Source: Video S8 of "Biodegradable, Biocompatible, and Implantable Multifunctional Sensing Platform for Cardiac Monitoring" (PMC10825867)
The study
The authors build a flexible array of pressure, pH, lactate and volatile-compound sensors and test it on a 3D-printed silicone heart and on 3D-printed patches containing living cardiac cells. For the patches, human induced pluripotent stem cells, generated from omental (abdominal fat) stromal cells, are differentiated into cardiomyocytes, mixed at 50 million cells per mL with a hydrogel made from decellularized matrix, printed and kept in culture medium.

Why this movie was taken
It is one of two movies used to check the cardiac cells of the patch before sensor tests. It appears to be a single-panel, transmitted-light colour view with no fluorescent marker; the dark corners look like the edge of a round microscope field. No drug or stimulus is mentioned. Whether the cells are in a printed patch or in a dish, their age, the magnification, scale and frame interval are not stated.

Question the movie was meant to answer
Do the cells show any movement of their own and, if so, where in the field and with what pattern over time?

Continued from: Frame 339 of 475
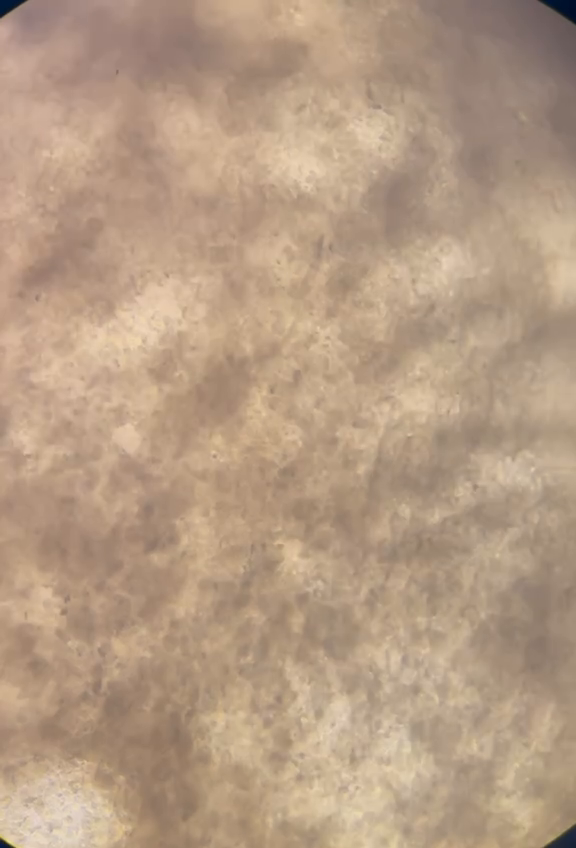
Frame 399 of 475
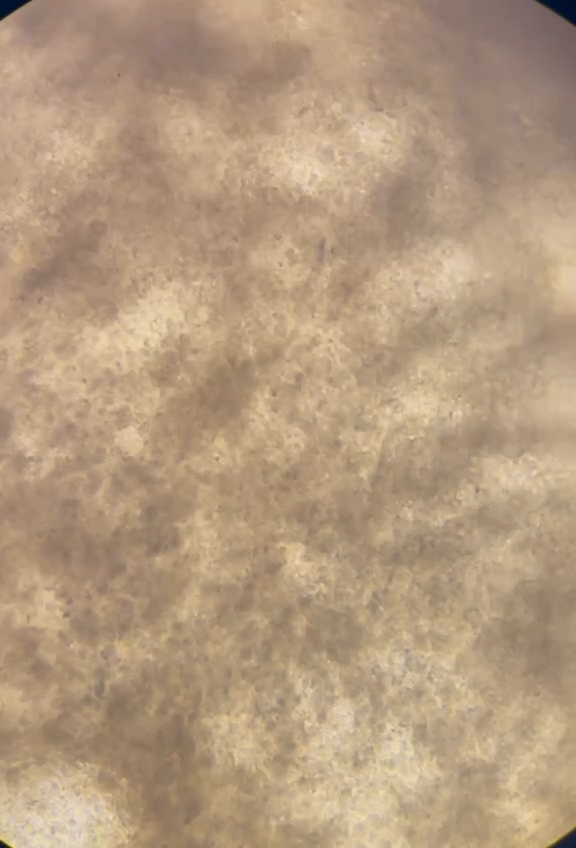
The cardiomyocytes make a third beat, and this one starts from the other side. Tissue on the left begins to shorten at about frame 352, drawing the field leftward, while the right-hand tissue around the fold-like line follows about three frames later. In the first two beats the right side led. By about frame 362 the whole view has again lost nearly 5% of its area and the fold region is once more the most shortened. Lower cells are dragged toward the top of the field, and spacing largely recovers by about frame 372. The thread above the centre sharpens and fades with the contraction; slow drift follows.

Equal strength from a different entry side suggests that the same contractile tissue was triggered from another site. In other human stem-cell-derived sheets, contraction can start at several places and need not follow the electrical order (PMC7511828), so the electrical origin is still unknown.

This beat peaks only about 69 frames after the second, against 166 before it: 2.3 and 5.5 seconds at an assumed 30 frames per second. An extra focus firing early is a plausible guess, and the rhythm is irregular.

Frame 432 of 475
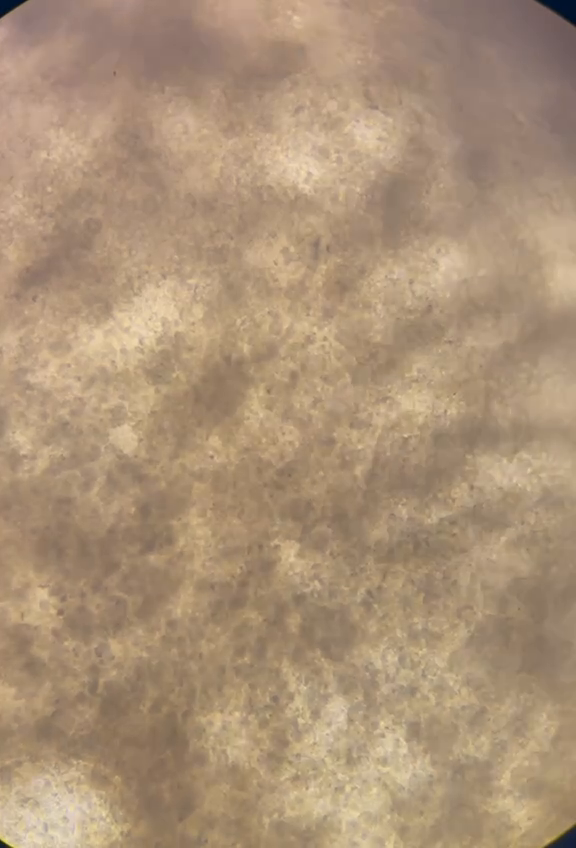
The cardiomyocyte mass is mechanically quiet after its third beat. The layer of rounded bodies stays in view, and the ring-shaped body and its neighbours in the pale lower tissue keep their spacing. The thread above the centre stays out of focus apart from its dark end, as in the other relaxed stretches. The dark end, the pale patch left of centre and the dark speck near the upper left all drift toward the left by similar amounts. Part of this drift is shared by the field edge, so camera and sample movement explain it better than cells pulling on one another.

The tissue is probably in diastole, with membranes depolarizing slowly toward the next action potential. Relaxation was nearly complete by about frame 372, so the quiet has lasted some 60 frames, about two seconds at an assumed 30 frames per second. The earlier pauses between beats were unequal, so this one cannot be used to predict when the next will come; a brief weak twitch in another layer could still be missed.

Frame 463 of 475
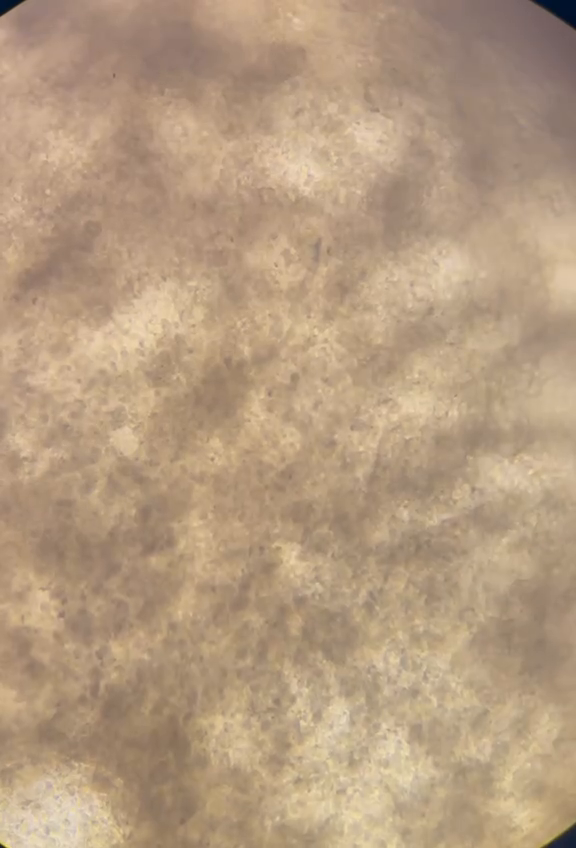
The cardiomyocyte mass shifts as a whole and returns, without shortening until perhaps the last frame or two. The tissue slides toward the top of the field to about frame 442, then back again by about frame 457. Bodies in the pale lower tissue, the pale patch left of centre and the dark speck near the upper left move by nearly equal amounts, so neighbouring cells keep their spacing and this is not a beat. The thread above the centre also stays out of focus.

The vertical shift is not shared by the field edge, so the tissue or its dish moved relative to the optics. Similar rigid slides occurred before frame 20 and around frames 180, 238 and 325. Contraction in tissue outside the view could tow this region, but small sample movements would look the same.

By frame 463 the lower cells have only just begun to move toward the top again, too little to interpret. At an assumed 30 frames per second the cells have rested for about three seconds since the third beat, a long pause after a short one, which fits irregular triggering.

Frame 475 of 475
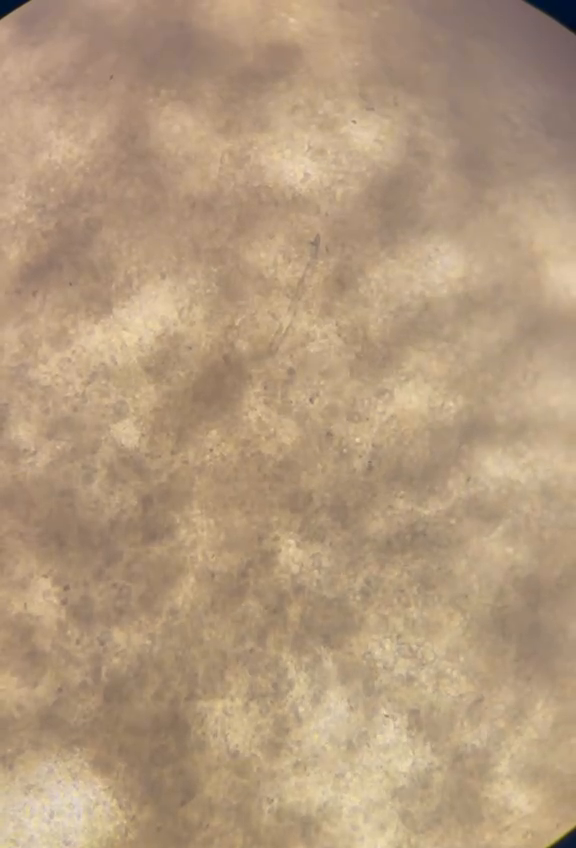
The cardiomyocytes contract together for a fourth time, and the right-hand tissue leads again. Cells around the fold-like line begin to shorten at about frame 464, the centre and left follow about two frames later and the lowest tissue last. By about frame 472 the view has lost about 4.5% of its area, close to the three earlier beats. The pale lower tissue is dragged toward the top of the field by roughly two to four cell-body widths, the pale patch left of centre moves less and the dark speck near the upper left barely moves. The field edge drifts a little the opposite way, so camera motion cannot have produced the pull. The thread above the centre sharpens again and remains visible as relaxation begins; about a fifth of the shortening has been released at the end.

Shortening takes about eight frames, or 0.27 seconds at an assumed 30 frames per second. Repeated strength and pattern suggest that most cells in view are recruited each time, probably through gap junctions and shared matrix.

This beat peaks about 110 frames after the third, or 3.7 seconds at the same assumed rate. With earlier gaps of 166 and 69 frames, the beating is slow and irregular.

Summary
The tissue should be human stem-cell-derived cardiomyocytes in a thick, uneven mass. From other work, such cells depolarize spontaneously, calcium release shortens their sarcomeres, and junctions and matrix pass excitation and pull to neighbours. This movie shows only the mechanical end of that chain.

The mass beats four times. Shortening peaks near frames 127, 293, 362 and 472, and each time the visible tissue loses 4.5 to 5% of its area while the edge of the microscope field does not follow. Cells shorten over about seven or eight frames and the first three beats are nearly nine-tenths relaxed 10 to 12 frames later; the fourth is still relaxing at the end. Between beats the cells keep their spacing. Several small slides of the whole mass, near frames 20, 65, 180, 238, 325 and 442, involve little or no shortening, and changes in focus, tone and zoom near frames 70 and 175 to 212 are optical.

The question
Yes, the cells move on their own, with no stimulus mentioned. The whole field contracts, but unevenly: local shortening is strongest around the fold-like line right of centre, about 7% of area, while displacement is largest in the lower tissue, which is dragged toward the top of the field by roughly two to four cell-body widths. The pattern is slow and irregular, with peaks about 166, 69 and 110 frames apart, or 5.5, 2.3 and 3.7 seconds at an assumed 30 frames per second. The right side shortens first in beats one, two and four, and the left side first in beat three, with delays of two to four frames. The electrical origin is not recorded and may lie outside the field.

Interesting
1. The third beat comes early and starts on the opposite side, yet is as strong as the others. A second pacemaking site is my preferred guess; changed conduction or uneven calcium release could also reorder the contraction, since in other sheets the order of contraction need not match that of excitation (PMC7511828). I am confident of the mechanical reversal, less of its cause. Wide-field voltage mapping with motion tracking would show where each beat starts.

2. The sides shorten two to four frames apart. In similar printed omentum-based patches signals exceeded 10 cm per second (PMC6548966). Without a scale or frame rate I cannot calculate a speed here; slow conduction, a roundabout path and delayed mechanical coupling all fit. Simultaneous calcium and voltage imaging at a known scale would separate them.

3. A thread above the centre sharpens in all four beats and at no other time. The contracting mass probably thickens or lifts this elongated cell or fibre into focus. I am confident of the association, moderately of the cause. Fast imaging at several depths, with vimentin and collagen staining, would test it.

4. The long pauses may reflect slow pacemaking, cool medium or blocked spread of excitation. Human stem-cell-derived cardiomyocytes beat more slowly as they cool and stop near 20 °C (PMC10098744), and the temperature here is not stated. My confidence is low. The rigid slides between beats might be pulls from tissue beating outside the view; filming the whole patch at controlled temperature, with and without a myosin inhibitor such as blebbistatin, would test both ideas.

